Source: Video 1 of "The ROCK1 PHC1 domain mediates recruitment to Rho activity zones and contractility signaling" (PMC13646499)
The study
The authors use live TIRF microscopy of adherent human U2OS cells to ask how the kinase ROCK1, an effector of the small GTPase Rho, is linked to Rho activity during cell contraction signalling.

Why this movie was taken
It compares full-length ROCK1 with a control and a Rho activity sensor. Three cells are shown, each as a pair of greyscale channels. Left of each pair: fluorescent GEF-H1 C53R, a constitutively active Rho activator that does not bind microtubules, expressed to stimulate the signalling network. Right: A, mCherry-ROCK1; B, control fluorescent protein (volume marker); C, Rho sensor (mCitrine-Rhotekin-GBD, binds active Rho). Panel letters follow the frame labels and figure legend; the video caption orders them differently, and sources disagree on the fluorophores in B. TIRF shows signal close to the attached membrane. Imaging began 42 h after plating; 7.5 frames/min (8 s apart), clock 00:00 to 29:52 min:sec. Scale bars 10 µm.

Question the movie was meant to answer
How does each right-hand signal behave over space and time compared with GEF-H1 C53R in the same cell?

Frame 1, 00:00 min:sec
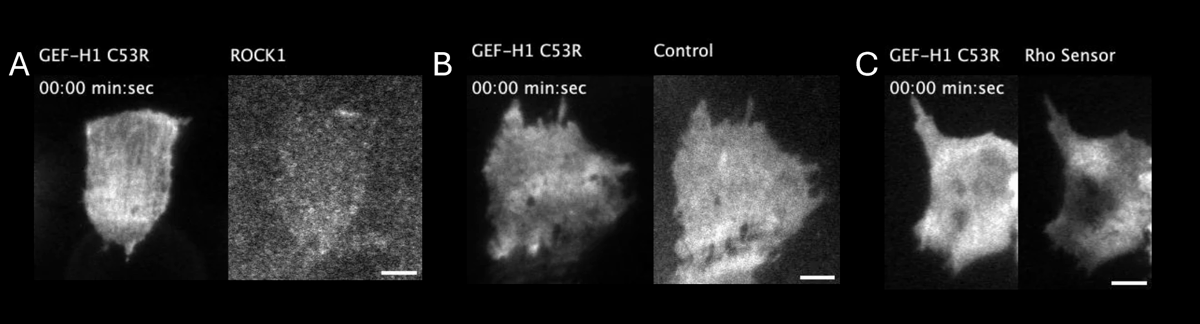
These adherent U2OS cells carry the Rho contraction network. GEF-H1 loads Rho with GTP, and active Rho engages effectors including ROCK, which promotes myosin II activity and so contraction. GEF-H1 is normally held inactive on microtubules; the C53R mutant escapes that restraint and keeps driving the network. In earlier work on such cells, active Rho recruited more GEF-H1 to the membrane, while slower actomyosin-linked inhibition shut Rho down, giving pulses and waves. The movie tests whether ROCK1 follows these activity patterns as the Rho sensor should, or behaves like the control protein, which mainly reports cell volume near the coverslip.

At the start, all three cells are spread and attached, and GEF-H1 C53R is abundant at the basal surface. In the ROCK1 cell it forms lengthwise striations, probably along actomyosin bundles, whereas ROCK1 is faint and grainy apart from a small streak at the broad edge; little of it is detectably enriched at the membrane. In the control cell, both signals fill much the same footprint. In the third cell, the Rho sensor is already patchy: it is low over a central zone where GEF-H1 remains plentiful and higher on either side, suggesting locally uneven Rho activity. One frame cannot show whether these patterns are pulsing.

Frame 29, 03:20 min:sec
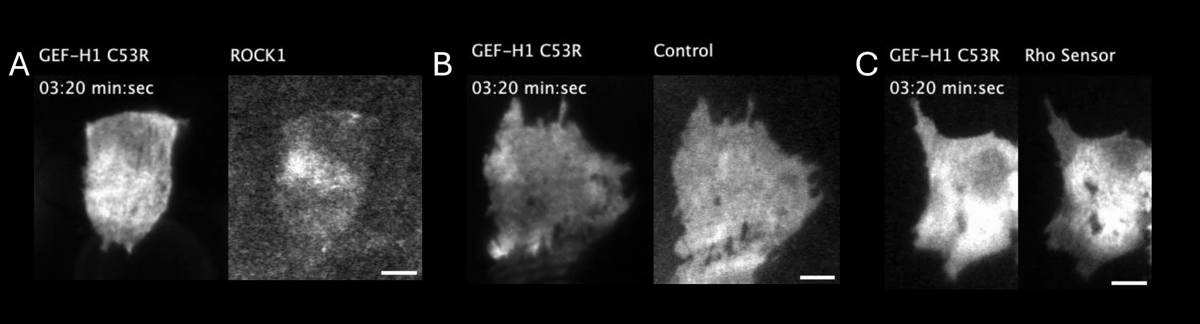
The Rho network is pulsing in these cells, which one frame could not show. In the sensor cell, the first active-Rho patches collapse within about 48 s, and most of the base stays quiet past 02:08. Activity then reappears along the margin facing a bright, sharply bordered object, probably a neighbouring cell, and by 03:20 has swept across much of the cell. GEF-H1 brightens over much of the same area, as expected if active Rho recruits its own activator; the lull probably reflects slower inhibition.

ROCK1 also comes and goes. It is enriched briefly at the broad edge, and a weak interior patch drifts toward the narrow end between about 01:20 and 02:08. A large central patch follows by 03:20, where GEF-H1 is modestly elevated. ROCK1 is probably being drawn from cytosol to membrane by local active Rho, though Rho is not measured in that cell. The control argues against a simple volume effect: GEF-H1 flares and fades between 00:48 and 02:08 while the control protein stays nearly even. Cell outlines barely change, so no strong contraction is evident yet.

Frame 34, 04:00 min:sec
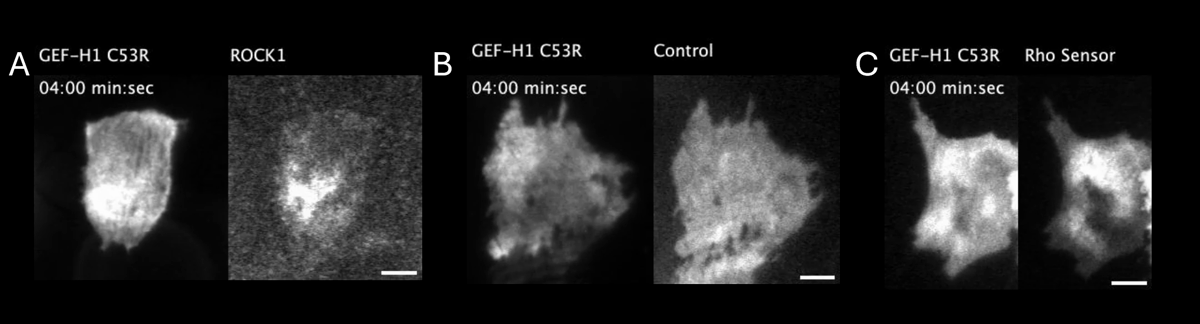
Rho activity now moves as a travelling pulse, and ROCK1 does too. In the ROCK1 cell, the centre of the ROCK1 patch shifts from mid-cell toward the narrow end by about 7 µm in 40 s, clearing behind as it brightens ahead. GEF-H1 strengthens toward the same end, its centre slightly in front. A translocating wave probably reflects ROCK1 binding and release at successive membrane sites as local Rho switches on and off, rather than molecules drifting along.

In the sensor cell, Rho shuts down first near the margin, where it had been strongest at 03:20; the quiet zone then enlarges and joins the two small gaps, leaving activity in an arc and a separate patch. That order fits delayed local inhibition following strong activation. GEF-H1 also becomes uneven, but stays substantial where the sensor has dimmed.

In the control cell, GEF-H1 rises on one side while the volume marker stays nearly even. Outlines hardly move, so a contraction response remains undetected.

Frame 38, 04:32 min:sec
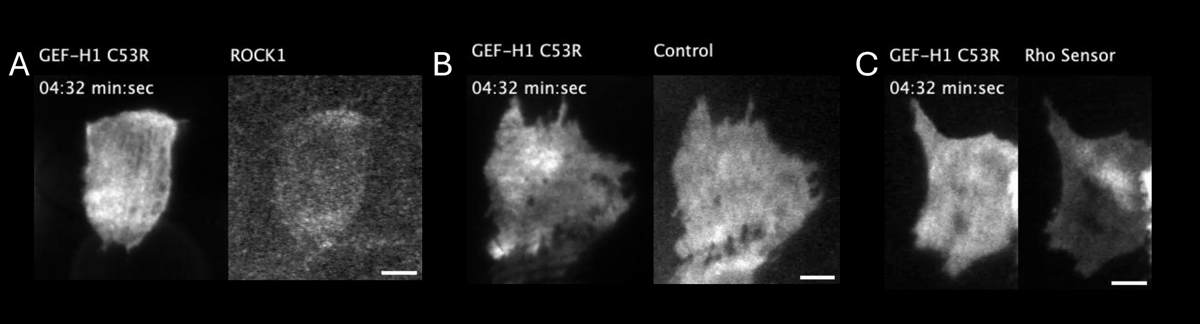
The pulses are now ending as inhibition overtakes activation. In the sensor cell, active Rho disappears from the isolated patch by about 04:24, and the arc thins from both flanks to a dim strip and a fainter remnant. GEF-H1 loses its patches but stays plentiful across the quiet base. Some of this is probably cytosolic GEF-H1 near the coverslip, but its presence is evidently not enough to keep Rho active. Inhibition may block GEF-H1 or speed GTP hydrolysis on Rho.

ROCK1 leaves the membrane just as fast: its patch breaks up by 04:16, leaves a weak band near the narrow tip at 04:24 and is almost gone by 04:32. GEF-H1 there fades less completely. Meanwhile ROCK1 gathers faintly along the broad edge, probably a new local activation.

In the control cell, GEF-H1 concentrates in a more interior patch while the volume marker stays even, again arguing against thickness changes. Outlines barely move.

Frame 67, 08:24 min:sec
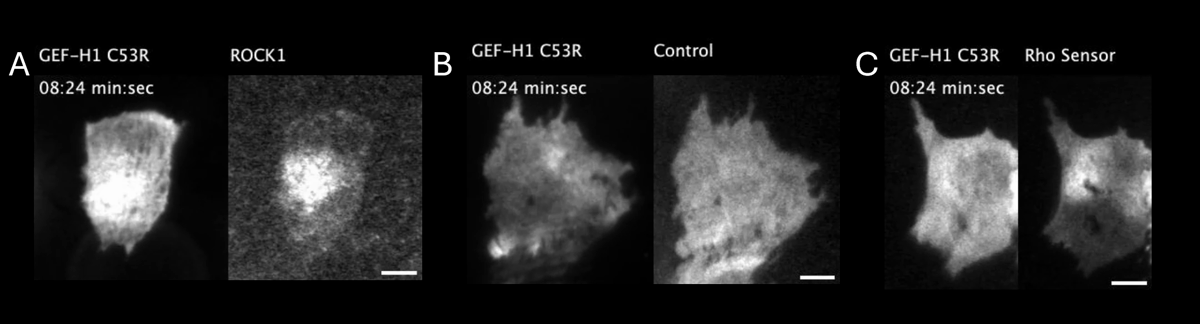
The network recovers from inhibition and fires again. In the sensor cell, Rho is almost silent across the base from 05:12 through 07:44, although GEF-H1 remains plentiful. By 08:24 active Rho has returned to roughly half the cell, about five minutes after the 03:20 pulse. This delay fits an excitable system with a refractory period, probably while actomyosin-linked inhibition decays.

ROCK1 first gathers in small patches, near the broad end at 05:12 and on the opposite flank at 05:52-06:32, which fade without spreading far, perhaps because the surrounding cortex is still inhibited. Then, between 07:44 and 08:24, it rises to its strongest mid-cell patch so far, with GEF-H1 brightening over the same region, as expected if local active Rho recruits both.

In the control cell, a third GEF-H1 pulse, after those of about 01:00 and 04:00, appears on one side by 07:04, moves inward by 07:44 and weakens, while the control protein stays nearly even. Outlines still show no clear contraction.

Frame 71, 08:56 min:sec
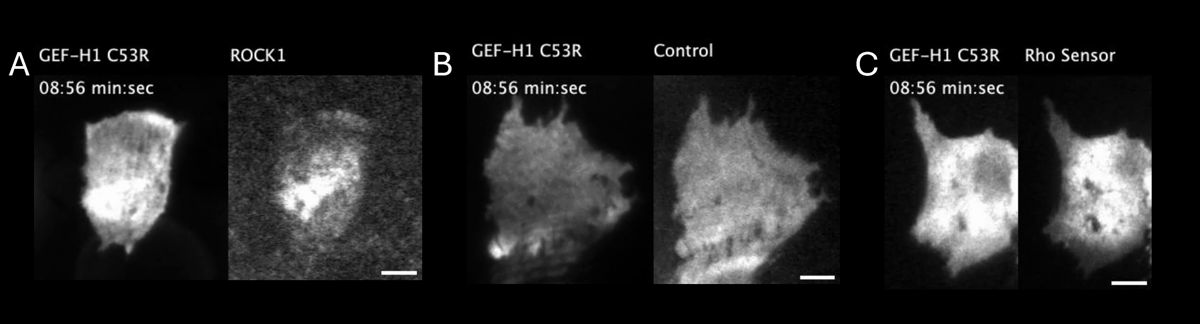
The recovered network now carries Rho activation into cortex that was still quiet at 08:24. In the sensor cell, the active-Rho front crosses roughly 11-13 µm in 32 s, about 0.35-0.4 µm/s, leaving only the far margin low. This is probably regenerative, with Rho-GTP recruiting GEF-H1 that activates neighbouring Rho, and GEF-H1 does brighten broadly with it. Beside the concave margin, where activity peaked around 08:32-08:40, Rho is already dimming by 08:56, so delayed inhibition appears to be following behind.

ROCK1 reaches its peak so far over mid-cell at about 08:40-08:48, then clears from the broad-end side and narrows into an oblique band. The patch as a whole shifts toward the narrow end by only 1-2 µm, so it rises and is trimmed from one side more than it travels, unlike at 04:00. GEF-H1 follows the same course, as expected if local active Rho recruits both.

In the control cell, the interior GEF-H1 patch is gone by about 08:40 while the control protein stays even. Outlines remain stable.

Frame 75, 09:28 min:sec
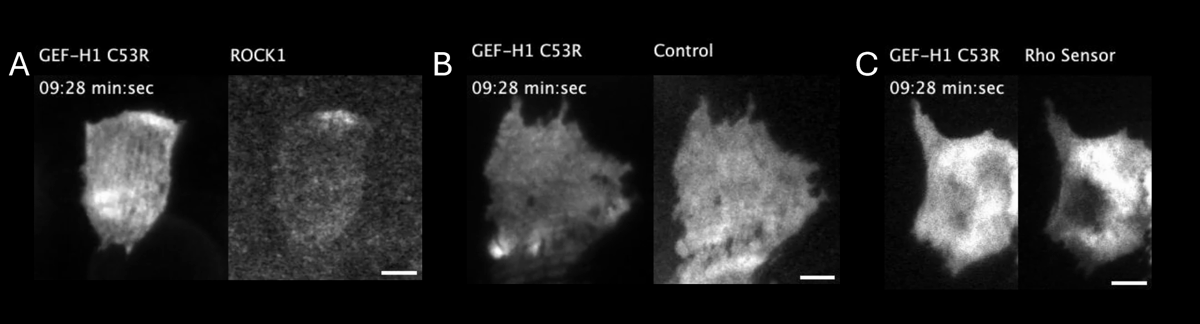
Inhibition now overtakes the second pulse while activation is still advancing at its front. In the sensor cell, Rho shuts down beside the concave margin, and by 09:28 the quiet zone has spread inward and taken in the small interior gaps. The opposite margin, still low at 08:56, fills with active Rho. Silencing does not simply follow firing order, because cortex near the base of the long protrusion also fired early yet stays active. Delayed inhibition therefore probably differs in strength or delay from place to place. GEF-H1 also drops in the quiet zone, but less deeply, consistent with loss of its Rho-GTP-bound pool above a cytosolic remainder.

ROCK1 leaves the membrane quickly: its oblique band thins and fragments largely in place and is nearly gone by 09:20, about 24 s later, so this wave dies before reaching the narrow tip. GEF-H1 there fades more gradually. ROCK1 then gathers at the broad edge, repeating the 04:32 sequence; GEF-H1 was already concentrated there, so the new recruitment probably reflects renewed Rho activity.

In the control cell, small GEF-H1 patches persist near one margin while the control protein barely changes.

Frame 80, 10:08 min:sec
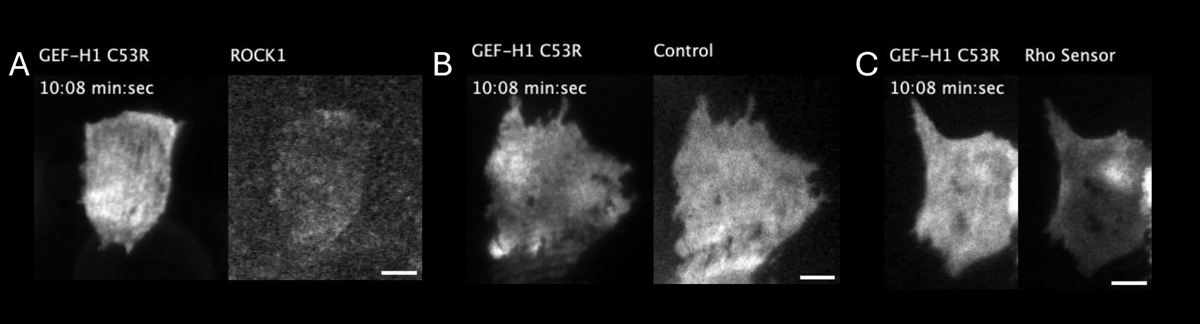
Inhibition now completes the second pulse in the sensor cell. Active Rho drops out of the strip along the margin farthest from the long protrusion by 09:52, while the larger band retreats from its edges into one compact interior patch by 10:08. GEF-H1 loses its patches but remains plentiful across the quiet cortex, as after the first pulse.

ROCK1 holds at the broad edge until about 09:52, then is nearly gone by 10:08. GEF-H1 fades there too, probably because local active Rho, which would recruit both, is collapsing. GEF-H1 meanwhile brightens by about 10% across the narrower half, peaking near 09:44-09:52, without any ROCK1 rise, so the two do not always track; Rho there may still be too low to recruit detectable ROCK1.

The control cell fires again: GEF-H1 rises on one flank from 09:44, and more weakly on the other, while the control protein stays even.

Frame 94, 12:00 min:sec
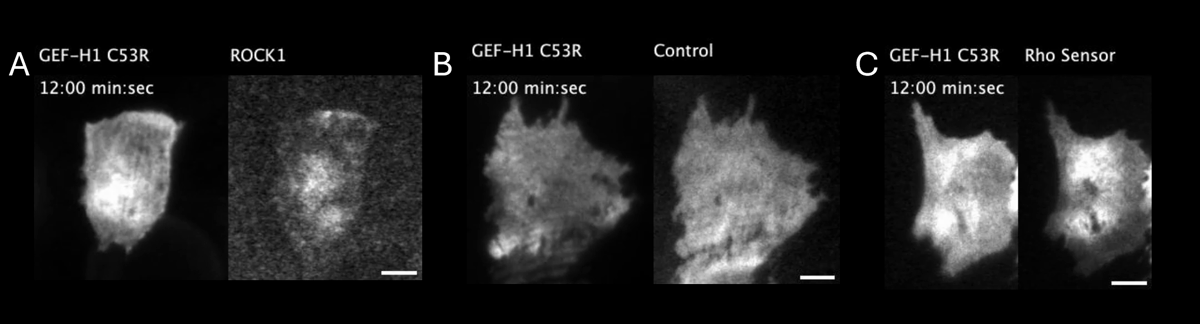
The network fires a third time, and in the sensor cell this pulse starts from a local focus. The last active-Rho patch dies by about 10:48 and the base falls quiet. At 11:12-11:20 Rho switches on in a spot beside the concave margin, then spreads roughly 7-10 µm between 11:20 and 11:44, as expected if Rho-GTP recruits GEF-H1, which brightens with it. By 12:00 activity has moved into two lobes and the ignition site is dimming, with inhibition probably following. This cortex refires after about three minutes, against about five before, so the delay is not a fixed clock.

ROCK1 gathers in small flank patches from 10:48, then by 12:00 concentrates strongly at mid-cell, toward the narrow end and at the broad edge, with GEF-H1 bright over the same interior.

The control cell's GEF-H1 pulse moves inward and has largely faded by 11:44 while the control protein stays even.

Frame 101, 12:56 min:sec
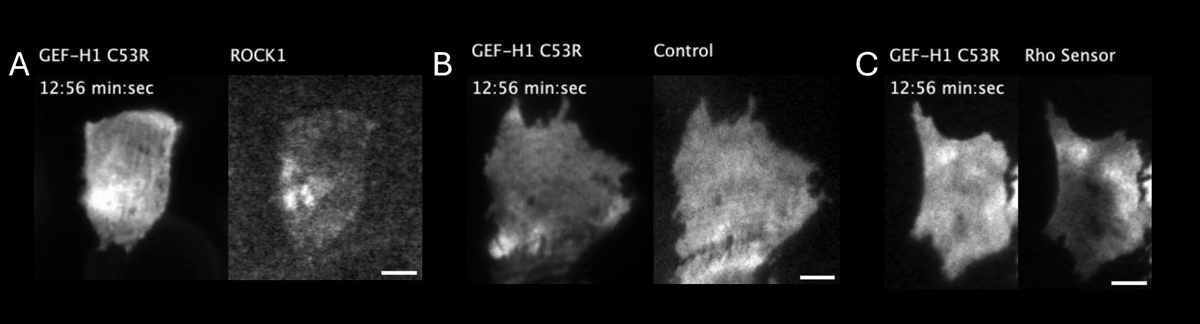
Delayed inhibition now hollows out the third pulse from where it began. In the sensor cell, Rho shuts off first at the ignition site beside the concave margin, and the quiet zone widens outward while activation still reaches new cortex: the far margins, low at 12:00, fill with active Rho by about 12:24-12:40. By 12:56 most of the interior is silent, leaving an arc along the side opposite the concave margin and a patch near the base of the long protrusion. Such outward spread with a refractory centre is expected of an excitable medium. GEF-H1 loses its lobes but keeps a similar small patch, so its enrichment partly follows active Rho.

A cell-free gap opens at 12:08-12:16 between this cell and its bright neighbour, as Rho activity reaches that flank. Either cell may have pulled back, and one coincidence cannot show that contraction did it.

ROCK1's interior patches merge and brighten to a peak near 12:32, then shrink to a compact patch on one flank, where GEF-H1 is also brightest. ROCK1 leaves the broad edge by about 12:48 although GEF-H1 remains there, so GEF-H1 abundance alone does not hold ROCK1.

In the control cell, small GEF-H1 patches persist while the control protein stays even.

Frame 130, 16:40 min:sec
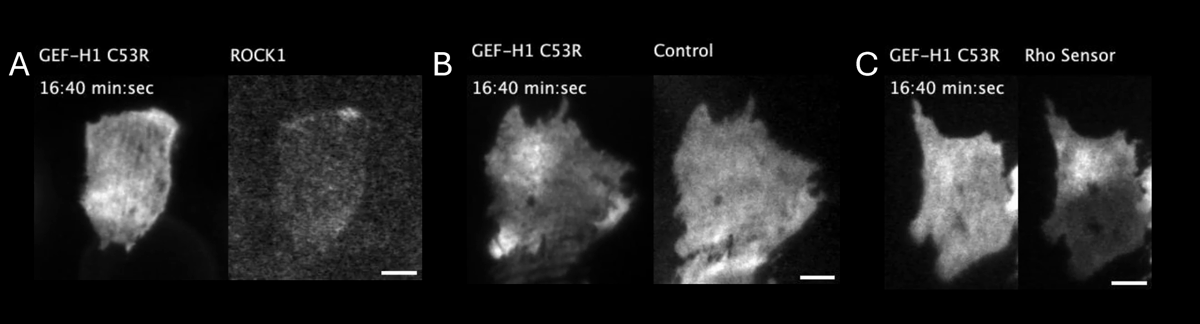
The network completes a fourth pulse and starts a fifth, each strongest in cortex that has had time to recover. In the sensor cell, the third pulse retreats to one margin by 13:36. By 14:16 Rho has reignited beside the concave margin, about 4 µm from the 11:20 focus and again about three minutes later, so this site may be especially excitable. Activity moves inward, splits into two lobes by 15:20 and largely fades by 16:00. By 16:40 active Rho fills the half nearer the long protrusion. The stronger far-end lobe of 15:20 stays silent, probably still refractory, but the weaker lobe near the protrusion fires again within about 80 s, so refractoriness may scale with the preceding activation. GEF-H1 brightens with the 15:20 lobes and more modestly with the 16:40 domain. The margin facing the neighbour retreats by 1-2 µm, the first local shape change large enough to measure.

ROCK1 leaves the interior by 13:36, gathers along the broad edge, then forms a mid-cell patch at 15:20 that shifts slightly toward the narrow end before vanishing by 16:40. GEF-H1 remains there, so ROCK1 again behaves more like the sensor's sharp on-off pulses.

The control cell's GEF-H1 fires around 13:36 and again by 16:40, without matching changes in the control protein.

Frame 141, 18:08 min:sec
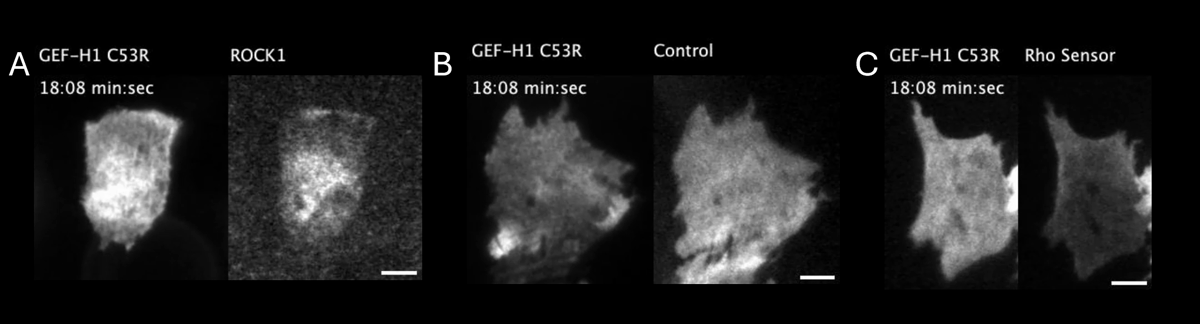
The fifth Rho pulse burns out in the sensor cell before covering the whole base. Active Rho first pushes away from the long protrusion, roughly 10-11 µm between 16:40 and 17:20, about 0.25 µm/s and slower than the 08:56 front, probably because it is entering cortex that is only partly recovered. Inhibition follows: by 17:36 a silent gap has opened behind the front, leaving separate patches that stay in place, dim and vanish by 18:08. The far end never fires. GEF-H1 gains a modest matching enrichment, then becomes even again while remaining plentiful.

ROCK1 re-engages the membrane at scattered interior foci around 17:20-17:36, which merge into a strong mid-cell domain by 17:52, then intensify toward the narrow end by 18:08. GEF-H1 brightens there too, and joint recruitment by active Rho remains the likely explanation.

In the control cell, the GEF-H1 pulse moves inward and disappears by 18:08 while the control protein stays even. Outlines remain stable.

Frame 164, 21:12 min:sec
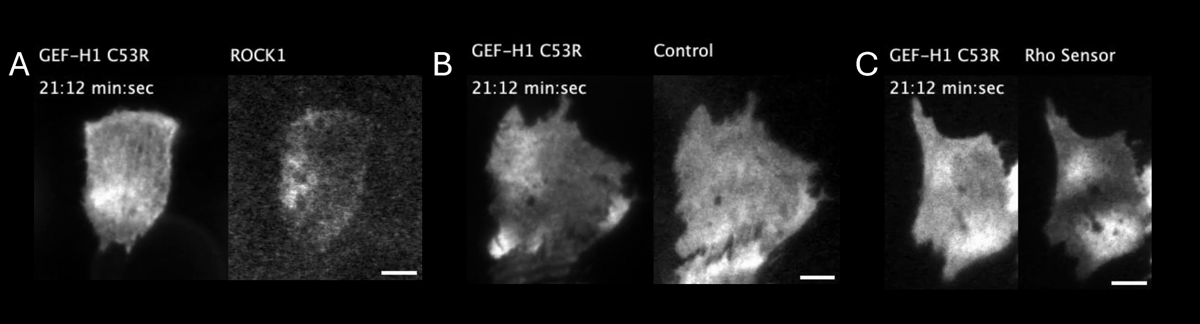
The network passes through another refractory lull and then fires again. In the sensor cell, active Rho stays low across the base for over two minutes, although GEF-H1 is plentiful. Only faint rises appear at 20:40, yet by 21:12 two strong domains stand apart, one beside the concave margin and one toward the end far from the long protrusion. That far end missed the fifth pulse, so its cortex had probably recovered most fully. GEF-H1 brightens in both domains, supporting Rho-GTP-driven recruitment.

ROCK1 clears the narrow half first, then leaves the interior by 19:12. It returns as a strong mid-cell patch at 20:40, with GEF-H1 elevated there, and 32 s later only one flank retains it. At a broad-edge corner ROCK1 is present at 18:40, while the interior is still bright, and persists to 20:08 after the interior has fallen quiet; the broad edge is then enriched together with the new interior patch at 20:24-20:40. Edge and interior therefore probably switch semi-independently.

In the control cell, GEF-H1 fires on one flank by 20:40 and spreads inward while the control protein stays even.

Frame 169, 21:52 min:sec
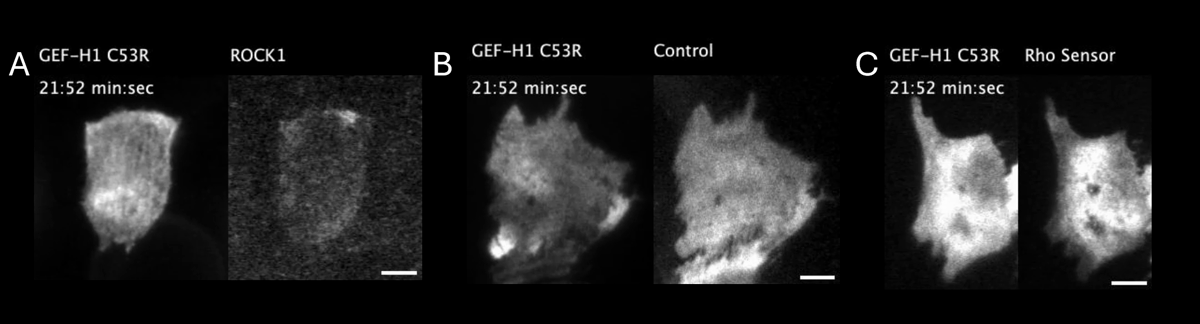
The sixth Rho pulse becomes nearly cell-wide as two separate activations meet. In the sensor cell, the domains beside the concave margin and at the far end expand toward each other and close a quiet gap of several µm by about 21:36-21:44. Each front probably recruits GEF-H1 into recovered cortex, and GEF-H1 brightens across the same bridge. By 21:52 only the flank nearest the neighbouring cell lags in both signals, while the far end, which fired early, is already dimming slightly, so delayed inhibition is probably starting there.

ROCK1's flank patch shrinks in place and is nearly gone by 21:44-21:52, without travelling to the narrow end. GEF-H1 fades there more slowly and less completely. ROCK1 then gathers at one corner of the broad edge, again firing as the interior shuts off; GEF-H1 was already enriched there, so new local Rho activity is the likelier trigger.

In the control cell, GEF-H1's flank patch shifts inward and weakens while the control protein stays even.

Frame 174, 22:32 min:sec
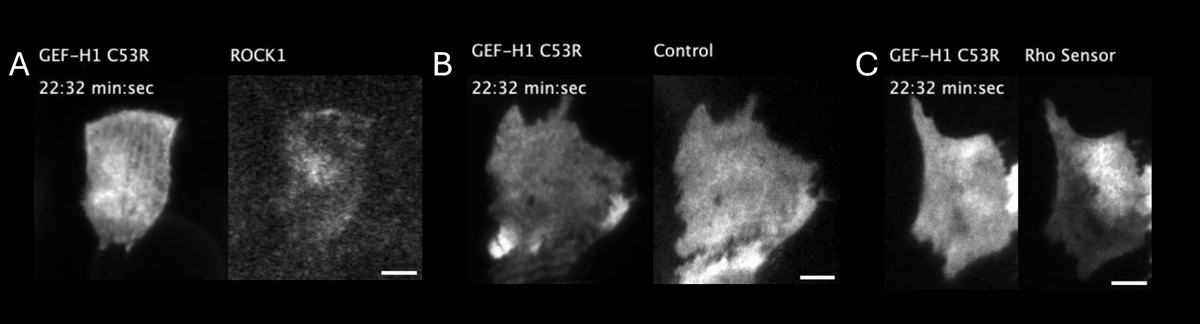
Inhibition now sweeps across the sensor cell, while activation is still reaching the last unfired cortex. Active Rho shuts off first at the far end by 22:00-22:08, then along the concave margin, and the quiet zones join across the base. By 22:32 activity survives mainly toward the neighbouring cell, the flank that lagged at 21:52 and has since brightened. Firing order thus again predicts silencing order, as delayed local inhibition would. GEF-H1 follows this shift with a shallower contrast, probably because cytosolic GEF-H1 remains in the evanescent field.

ROCK1 appears at the second broad-edge corner by 22:00-22:08, then in nearby interior by 22:16, and builds a strong mid-cell patch by 22:32 as the edge fades. Activation may have spread inward here, so edge and interior can perhaps be coupled. GEF-H1 brightens mid-cell too, while its narrow-end band, which lacked strong ROCK1, fades.

In the control cell, GEF-H1's flank patch dissolves by about 22:16 while the control protein stays even.

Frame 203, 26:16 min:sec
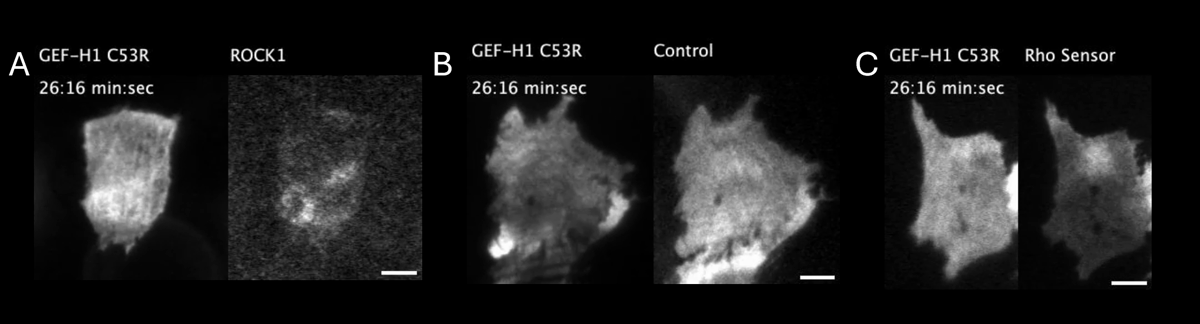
The network finishes its sixth pulse, rests, and restarts from a local site. In the sensor cell, active Rho shrinks to one spot near the neighbouring cell by 23:12 and is gone by 23:44. The base then stays quiet for about two minutes, with only a faint flank rise at 25:36, until Rho ignites near the base of the long protrusion by 26:16. This lies about 12 µm from the 11:20 focus and closer to where the fifth pulse and one domain of the sixth arose, so more than one patch of this cortex seems easily excited. GEF-H1 rises modestly around the new focus, although it was plentiful throughout the lull.

ROCK1's mid-cell domain is strong at 22:56-23:12, then splits into a broad-edge patch and a narrow-end band, and nearly vanishes by 24:24 while GEF-H1's narrow-end band persists. A flank focus starts at 24:56, strengthens by 25:36, and becomes an oblique band plus a small ring toward the narrow end. The ring hollows from within without clearly widening, so local inhibition probably begins where ROCK1 was densest.

In the control cell, GEF-H1 rises weakly on one flank around 23:50, dips, then rises again from about 25:00 and is still climbing at 26:16, while the control protein stays even.

